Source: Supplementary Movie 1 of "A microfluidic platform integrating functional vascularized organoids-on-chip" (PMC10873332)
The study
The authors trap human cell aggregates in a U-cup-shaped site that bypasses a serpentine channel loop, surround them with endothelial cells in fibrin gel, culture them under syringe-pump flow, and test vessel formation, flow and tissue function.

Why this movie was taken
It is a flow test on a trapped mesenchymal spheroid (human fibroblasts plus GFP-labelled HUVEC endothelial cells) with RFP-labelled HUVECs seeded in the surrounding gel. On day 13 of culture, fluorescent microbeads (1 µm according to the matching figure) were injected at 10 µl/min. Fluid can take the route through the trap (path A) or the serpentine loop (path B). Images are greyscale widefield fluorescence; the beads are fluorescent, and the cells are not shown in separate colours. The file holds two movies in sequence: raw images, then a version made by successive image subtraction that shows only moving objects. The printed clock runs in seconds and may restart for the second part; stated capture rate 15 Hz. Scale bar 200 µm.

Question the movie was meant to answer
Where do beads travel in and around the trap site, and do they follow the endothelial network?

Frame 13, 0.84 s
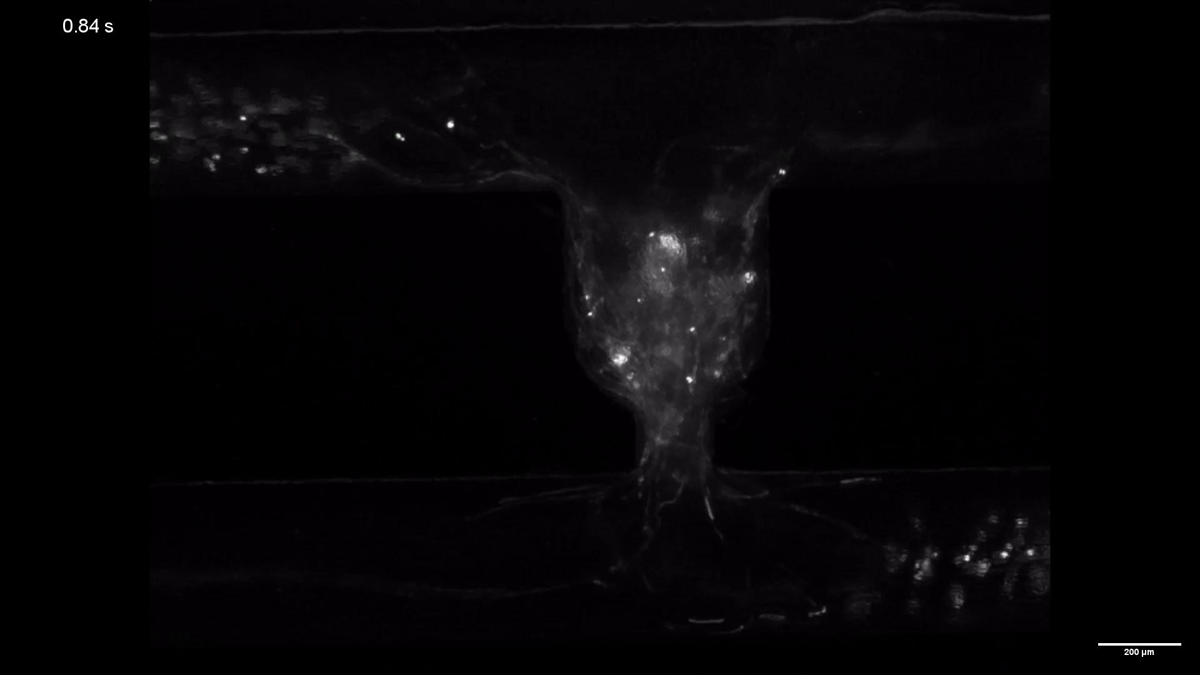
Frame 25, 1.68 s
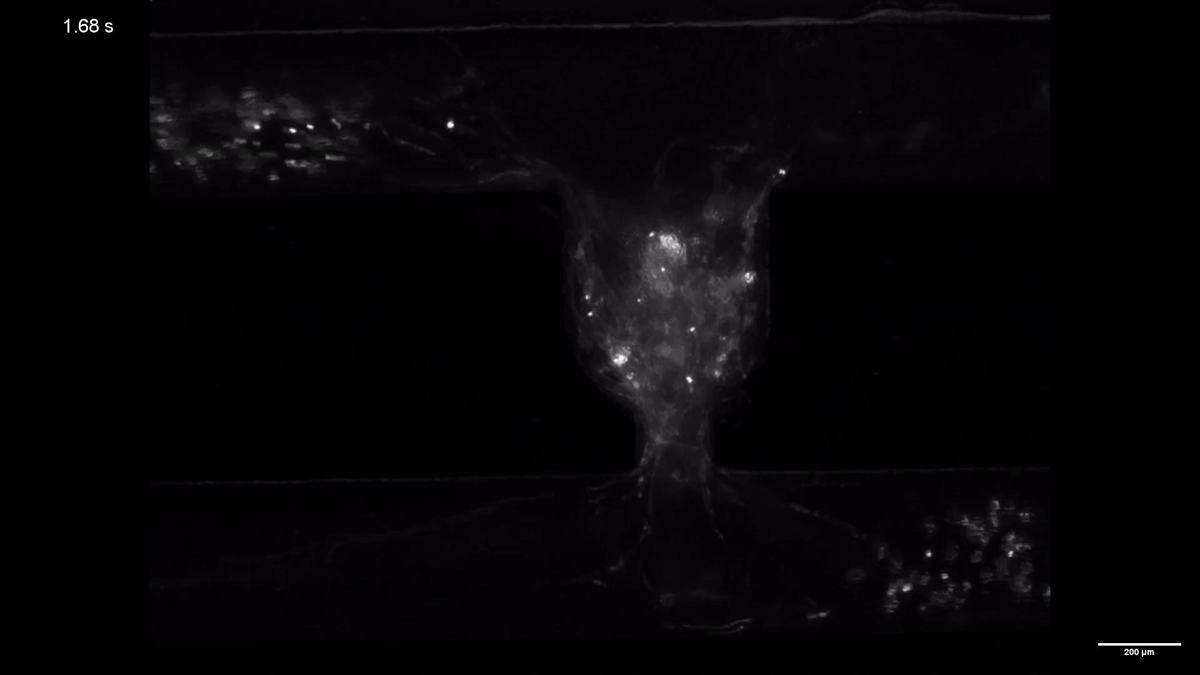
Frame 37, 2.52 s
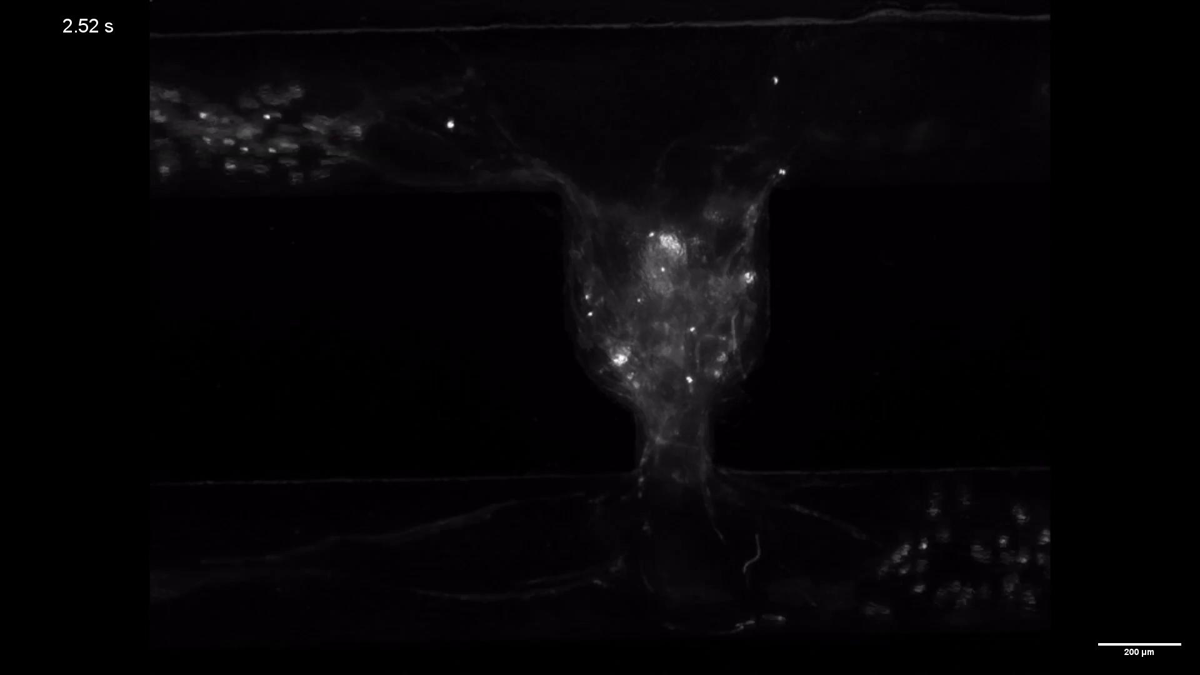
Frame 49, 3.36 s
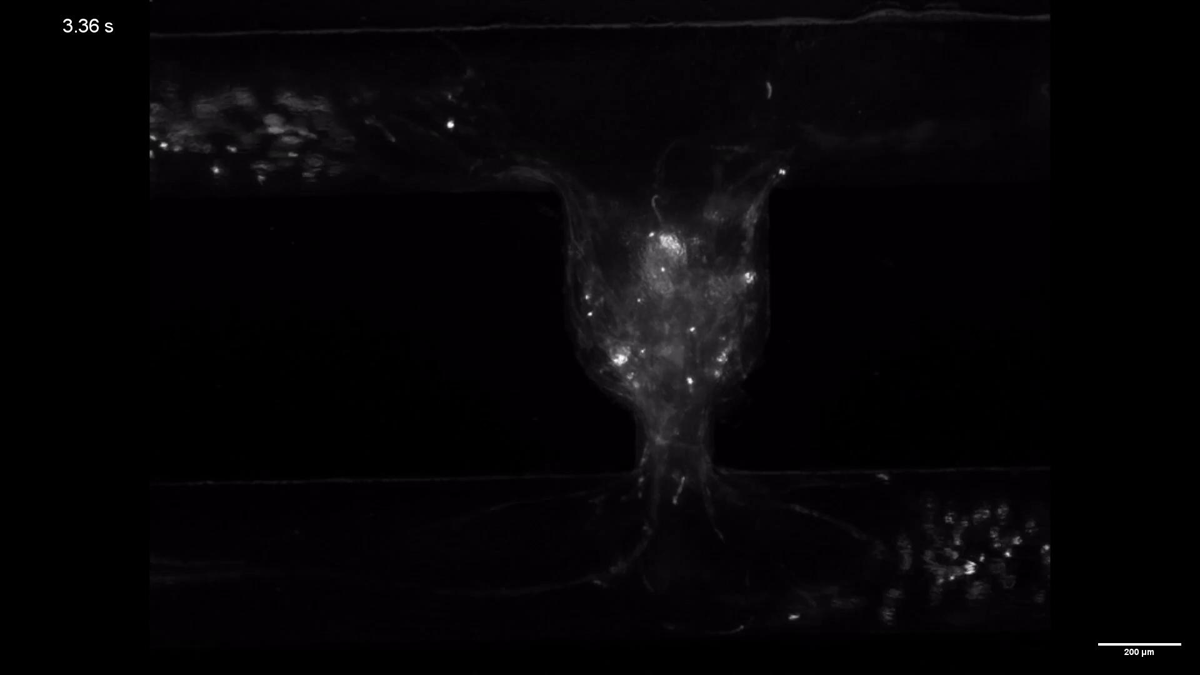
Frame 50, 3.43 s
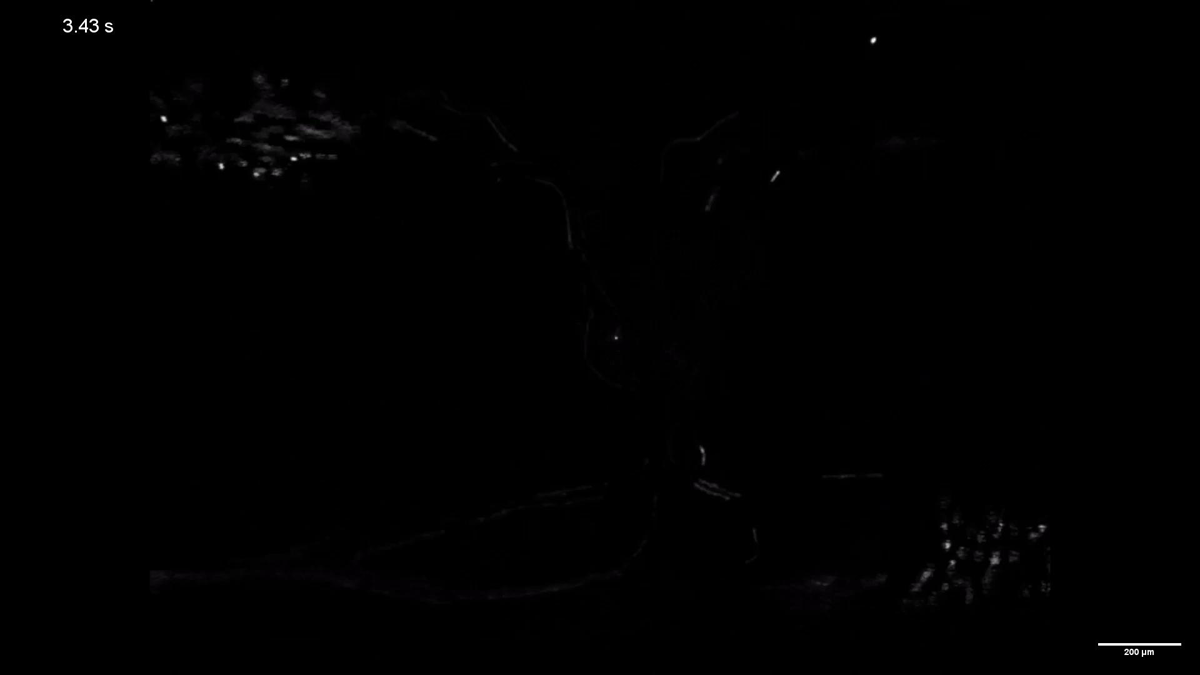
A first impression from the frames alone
Core spots recur at the same few sites, lined up along the trap axis. Frames: compact moving-bead spots are not scattered. One site just below the clump lights up in raw frames 6, 11, 14 and 41 and in subtracted frames 62, 71 and 89; some subtracted frames replay raw ones, but at least four separate raw or replayed moments remain (6, 11/14, 71, 41/89). Another site at the mouth lights up in frames 6 and 17 (replayed in 65), and hooked tracks sit there in frames 33, 39, 49, 82 and 87. Other spots fall roughly on the same line (68, 87, 90). Short tracks in frames 79 and 96 join parts of this line. This revises Notes 6 and 12, which treated the spots as beads pausing in different places. Inference: one fixed central vessel may rise and dip through the focal plane, so beads show as dots where it runs in depth, or it may have narrow or low-shear points where beads slow. Either would make the core a perfused axial route that looks poorly perfused in widefield.

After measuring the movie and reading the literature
Beads reappear as dots at fixed core spots
In one cell ball with small vessels, flowing beads show up again and again as sharp dots at the same few places in its middle, but the movie cannot tell whether they briefly stop there or travel toward the camera.

The cause cannot be decided from this movie. There is no z-stack, bright dots are near saturation, and the raw and subtracted halves do not hold the same frames: four subtracted frames match no raw frame and three raw frames have no match. Dwell in consecutive frames is therefore only nominal.

The recurrence is seen. After removing replays, one point under the bright clump accounts for 5 of 16 bright spot episodes in the core, in raw frames 4-6, 10-11, 14-15, 23 and 41. It repeats to about 1-1.5 um while drift is at most 0.05 pixel. Five at one point was not reached in 20,000 random placements along the bead tracks, with or without traffic weighting. One unmatched subtracted frame lights the same point strongly and another weakly. Four other sites, including the mouth, light at least twice.

The single line is not supported as a single vessel. The 11 sites are elongated along the trap, but span about 170 um sideways, and three lie across the axis. The projection shows a vessel forking toward the left and right dots, and the authors' skeleton links them sideways and fans out below. This is a branching perfused patch.

Why dots? Slowing or a brief stop is my slight preference. Three of five visits at the main site span two or more printed frames, sharp dots there resemble static beads, a tail leaves in frame 15, and one bead elsewhere in the core arrives and remains to the end. Against it, 10 of 16 episodes last one frame, only one of five main-site visits has a clear tail, and the arms fade before the site. A vessel turning toward the camera would explain that nearly as well, and both may hold.

Other movies cannot test recurrence. In Movie 4 a single larger bead creeps and then runs, which shows uneven transit only.

The paper prints the dots in Supplementary Fig. 6b without comment, and reports network-wide perfusion without preference and speed depending on cross-section. The nearest opened study describes red cells lingering at a fork apex. What remains new is small: recurrent dots of 1 um beads at fixed core points in one tissue, over 49 raw frames, about 3.4 s by the printed clock.

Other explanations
(1) A vessel segment running along the viewing axis, so moving beads look like dots: about 40%, and may coexist with slowing. For: mostly tail-less, one-frame dots; 1 um-scale recurrence; arms fading near y270-280. Against: unchanged sharp dots in nominally successive frames and lateral tracks through the same points.
(2) One central axial vessel, as the reader also proposed: under 10%, since sites spread about 170 um sideways and lie on branches. A short depth run within the branching patch stays possible under (1).
(3) One tethered or blinking object at x652: about 7%. No remnant between visits (baseline 0-12) and two sites lit together in 10, plus a tail in 15, speak against it; not excluded.
(4) Replay, drift, hot pixel or compression: about 3%. Replays were excluded from the five visits, drift is at most 0.05 px, and some dots join tracks. Compression may freeze centroids.
(5) Pump pulsation: about 3%. No matching change in channel streak length, only weak core periodicity (0.20 at 11 frames), and streaks coexist with dots.

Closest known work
PMC11480766 (opened) is the nearest: red cells reach a bifurcation apex at almost zero velocity, linger, then enter a daughter vessel; 0.11 of cells linger at its threshold. Same: possible transient stop at a fixed branch point. Different: deformable cells, a defined planar fork, 395 fps tracking with measured residence. Left as new here: only that successive 1 um beads reappear at fixed core points in one self-assembled network, with cause unproven. PMC10873332 (source, opened): same images, dots visible but not described. PMC13351919 (not opened; abstract): rigidified red cells linger at arteriole forks in vivo; closer to stiff beads. PMC13334891 (not opened): capillary stalling in vivo. Searches found no map of recurrent bead stops in a chip-grown spheroid; they cover titles and abstracts only.

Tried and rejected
Periodicity: x652 y234 lights at 9, 20, 31, 42, but core autocorrelation at lag 11 is only 0.20. Equal brightness as proof of one object: rejected, peaks near saturation. Dwell time in seconds: dropped, because the two exports differ in frames 50, 63, 70, 72 and 15, 22, 24. Dead time between exposures as cause of missing tails: channel displacement 9-14 px per frame against objects 8-18 px long including blur; plausible, not measured. Movie 2 as an independent time course: it cumulates skeletons. Movie 3 final stop: frozen frames 186-189. Frame 6 streak flux failed to segment and is not used.

